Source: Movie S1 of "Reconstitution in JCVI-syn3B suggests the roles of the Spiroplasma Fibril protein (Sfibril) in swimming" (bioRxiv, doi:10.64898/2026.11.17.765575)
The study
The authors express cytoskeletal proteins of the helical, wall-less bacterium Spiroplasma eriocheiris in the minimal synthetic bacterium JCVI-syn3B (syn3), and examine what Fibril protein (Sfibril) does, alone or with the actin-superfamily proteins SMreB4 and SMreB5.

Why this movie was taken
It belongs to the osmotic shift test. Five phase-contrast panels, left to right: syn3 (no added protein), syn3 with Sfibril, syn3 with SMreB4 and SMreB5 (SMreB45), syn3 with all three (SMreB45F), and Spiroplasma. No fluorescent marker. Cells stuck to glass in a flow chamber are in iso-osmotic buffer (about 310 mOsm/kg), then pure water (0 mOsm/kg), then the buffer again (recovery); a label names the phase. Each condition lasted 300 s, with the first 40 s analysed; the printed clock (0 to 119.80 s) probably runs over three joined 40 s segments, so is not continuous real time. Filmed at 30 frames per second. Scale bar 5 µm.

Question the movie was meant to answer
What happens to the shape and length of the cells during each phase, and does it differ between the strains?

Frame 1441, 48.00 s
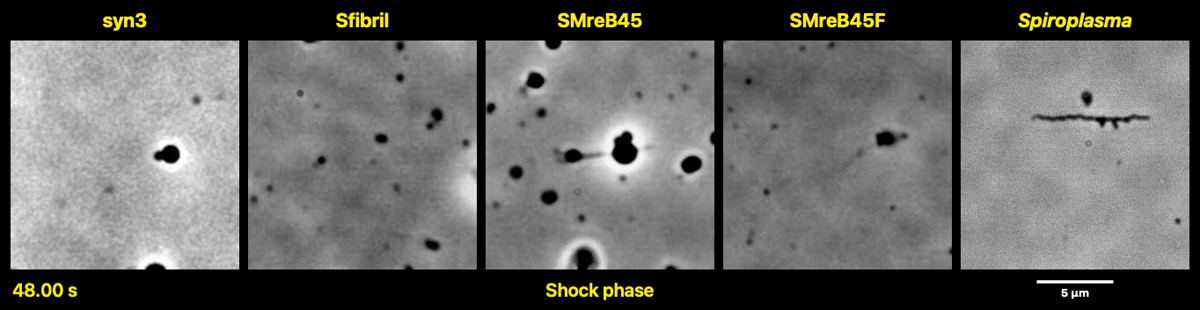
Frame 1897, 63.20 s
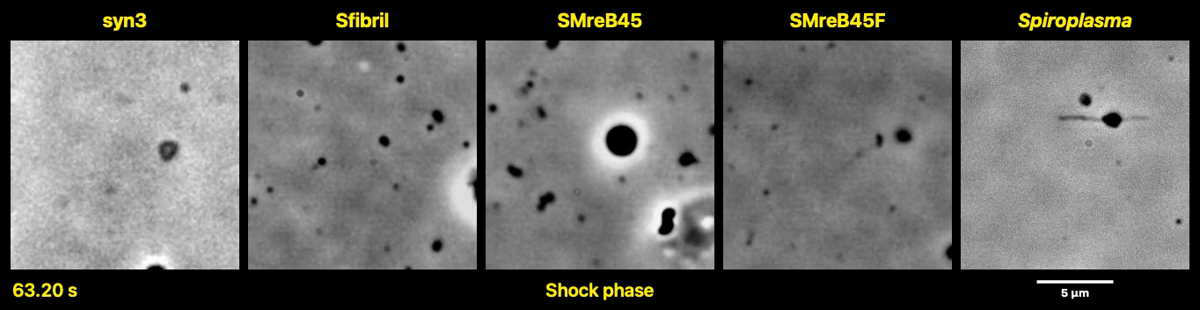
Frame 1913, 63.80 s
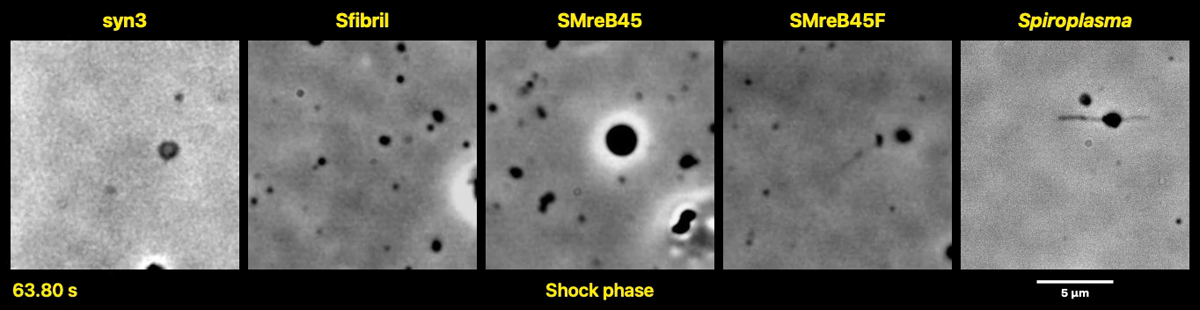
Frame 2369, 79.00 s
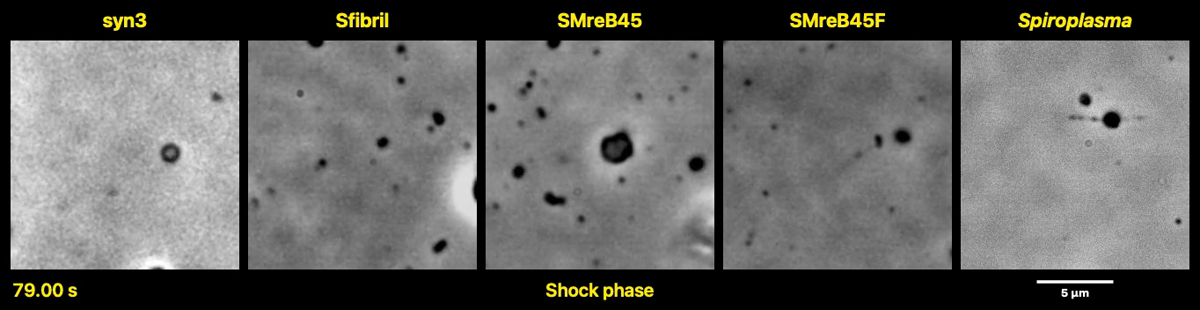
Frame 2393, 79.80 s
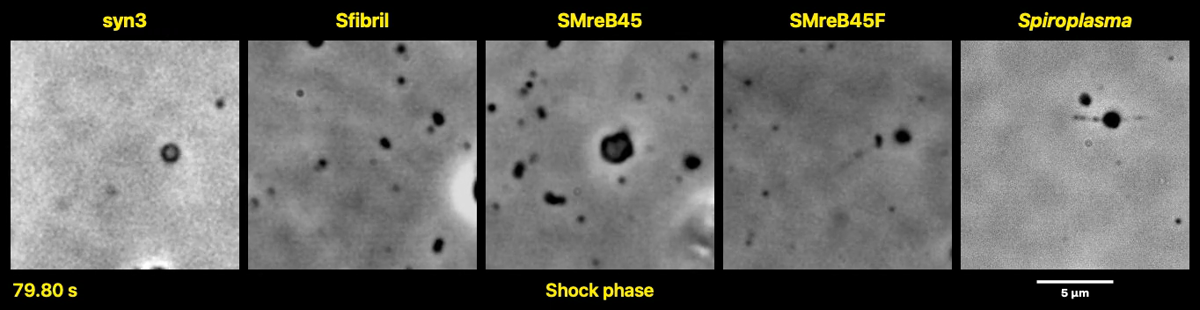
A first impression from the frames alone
The post-shock branches may be the return of side processes present before the cell swelled. Seen: at 46-48 s the filament carries a cluster of short side processes about 1 µm long at the old tangle. One swelling swallows them by 50.6 s, the cell becomes a sphere, and in recovery it deflates into several arms and a knobbed X (about 101-112 s). Inference: the X need not be new damage caused by rapid water loss. A branched or folded ribbon could have persisted inside the sphere and guided the membrane as it deflated, a form of topological memory without recovery of length. Passive tubulation of spare membrane, or other cells caught in the tangle, could give the same picture.

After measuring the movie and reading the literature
Long or tangled Spiroplasma re-emerge branched after swelling
A very long wall-less Spiroplasma cell with short side stubs swelled into a ball in water and came back with more arms than before, and these movies cannot tell whether its old shape or simply its large size decided this.

What could not be shown comes first. Whether the arms are a return of the earlier side processes cannot be decided from these movies. Ribbon and membrane are unlabelled, and the comparison needed, large unbranched cells against small branched ones, is hardly present.

The description itself holds for this one cell. It starts as a smooth two-ended filament of nearly 11 µm, curls into a tangle by its anchored end, and when pulled straight in the shock segment carries two thin side processes and a bleb. Swelling begins there and ends in a sphere about 1.2 µm across. In recovery one arm reaches back to the anchor, several more burst from the hub, and a knobbed X remains. Ends go from 2 to 4 and then to 5-7, so branches follow branches without matching them. The earlier tangle was no fixed structure: it had once opened into a smooth filament. The processes are mostly single thickness and no second full-length cell joined; a small piece might have.

I first took sphere size to explain the arms. A test on 14 panels of Movie S2 went against this. Ends after recovery follow ends before (rho 0.70) at least as well as sphere diameter (0.62), and the two predictors are tied to each other (0.68). Of 7 panels with two ends, 5 came back with two and 2 scored three, which look like single filaments by eye; of 7 with more, 6 came back with three to five. Masks were imperfect in several panels. The long SMreB45F filament that returns with four ends had three before, from forked tips, so it is only weak evidence. The arrowed Spiroplasma of Fig 3A, one bent line before and a branched hub after, speaks against memory, but it is one cell in stills with knobbed ends.

Four readings remain: new outgrowth from a large deflating sphere (about 35%), memory in the ribbon (25%), a folded unbranched ribbon emerging as loops (25%; a hairpin loop is visible in an SMreB45F cell), and merged pieces (10%). Size alone is not enough: the single SMreB45 cell in S1, without Fibril, made the largest sphere and regrew only a stub, but that is one cell.

The paper measures axial length only; Fig 3A and its movies show branching without comment. Fig S3 could not be seen. Branched wall-less cells carrying these proteins are known from failed division (PMC9663586); branching within tens of seconds after an osmotic sphere is what remains new. Next: score arms in long, cleanly unbranched cells and short branched ones, with labelled Fibril and membrane.

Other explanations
(a) Topological memory: an earlier branched or folded ribbon guides the arms (about 25%). For: best single predictor in 14 panels (rho 0.70); no clearly two-ended cell in S2 came back plainly branched (0 of 7 by eye); hub, sphere and process cluster share a site. Against: arms outnumber the processes in the focal cell; Fig 3A arrowed cell; link with size; the earlier tangle of this very cell had once undone completely. (b) Ribbon of kept length re-emerges folded, giving loops and hairpins that look like arms (about 25%). For: open hairpin loop in the recovering S1 SMreB45F cell (frames 2581-2701) and a loop-like arm at frames 3043-3049 here. Against: later arms look free-ended. (c) Other cells or pieces merged in the tangle (about 10%). For: neighbouring beads and spheres merge in S2, and a 2 µm piece is below detection. Against: darkness shows no added full-length cell. (d) Ribbon damage from fast water loss (about 5%): not testable here. The T shape of the S1 SMreB45F cell is not evidence for memory: its short vertical piece is a separate stationary object, which also inflates that panel's 'before' count of 3 in a check.

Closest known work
Nearest opened: PMC9663586 (passages), Mycoplasma capricolum expressing Spiroplasma MreB1-5 and fibril is branched in 47% of elongated cells, attributed to failed division. Same: wall-less filament, same protein family, branches. Different: growth, no swelling; what is left as new is branches forming within tens of seconds on return from an osmotic sphere. PMC4981714 (opened, passages): Y-shaped Spiroplasma linked to division, multi-arm forms under antibiotic; no swelling. PMC3931623 (opened, passages): osmotic shock only to lyse S. melliferum. PMC7609405 (opened, passages) and PMC8432965 (opened, no match): no osmotic recovery. PMC11214096 (not opened, abstract): nanotubes on osmotic deflation of lipid vesicles, without cytoskeleton.

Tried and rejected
Withdrawn: my first claim that sphere size separates outcomes and that the long SMreB45F cell was a clean unbranched refuter; a check gives size no advantage and that cell 3 ends before swelling. The second SMreB45F panel (row 3, left) gives 4 ends before and 4 after at the lower threshold, 2 and 2 at the stricter one, and touched a large aggregate, so it is no refuter either. Added-cell test by darkness: nothing full-length, sensitivity about 15% (a check printed nothing). Double-hairpin test by line density: not favoured. Skeleton counts give 2 on the smooth filament in 5 of 6 frames, so they detect the simple case, but masks missed part of the cell in at least two S2 panels (row 2 left Spiroplasma, row 3 right SMreB45F), seen in the overlay of; one SMreB45F cell had not yet deflated. Tests that the claim needs and that cannot be run here: labelled ribbon and membrane, large unbranched cells, tomography.

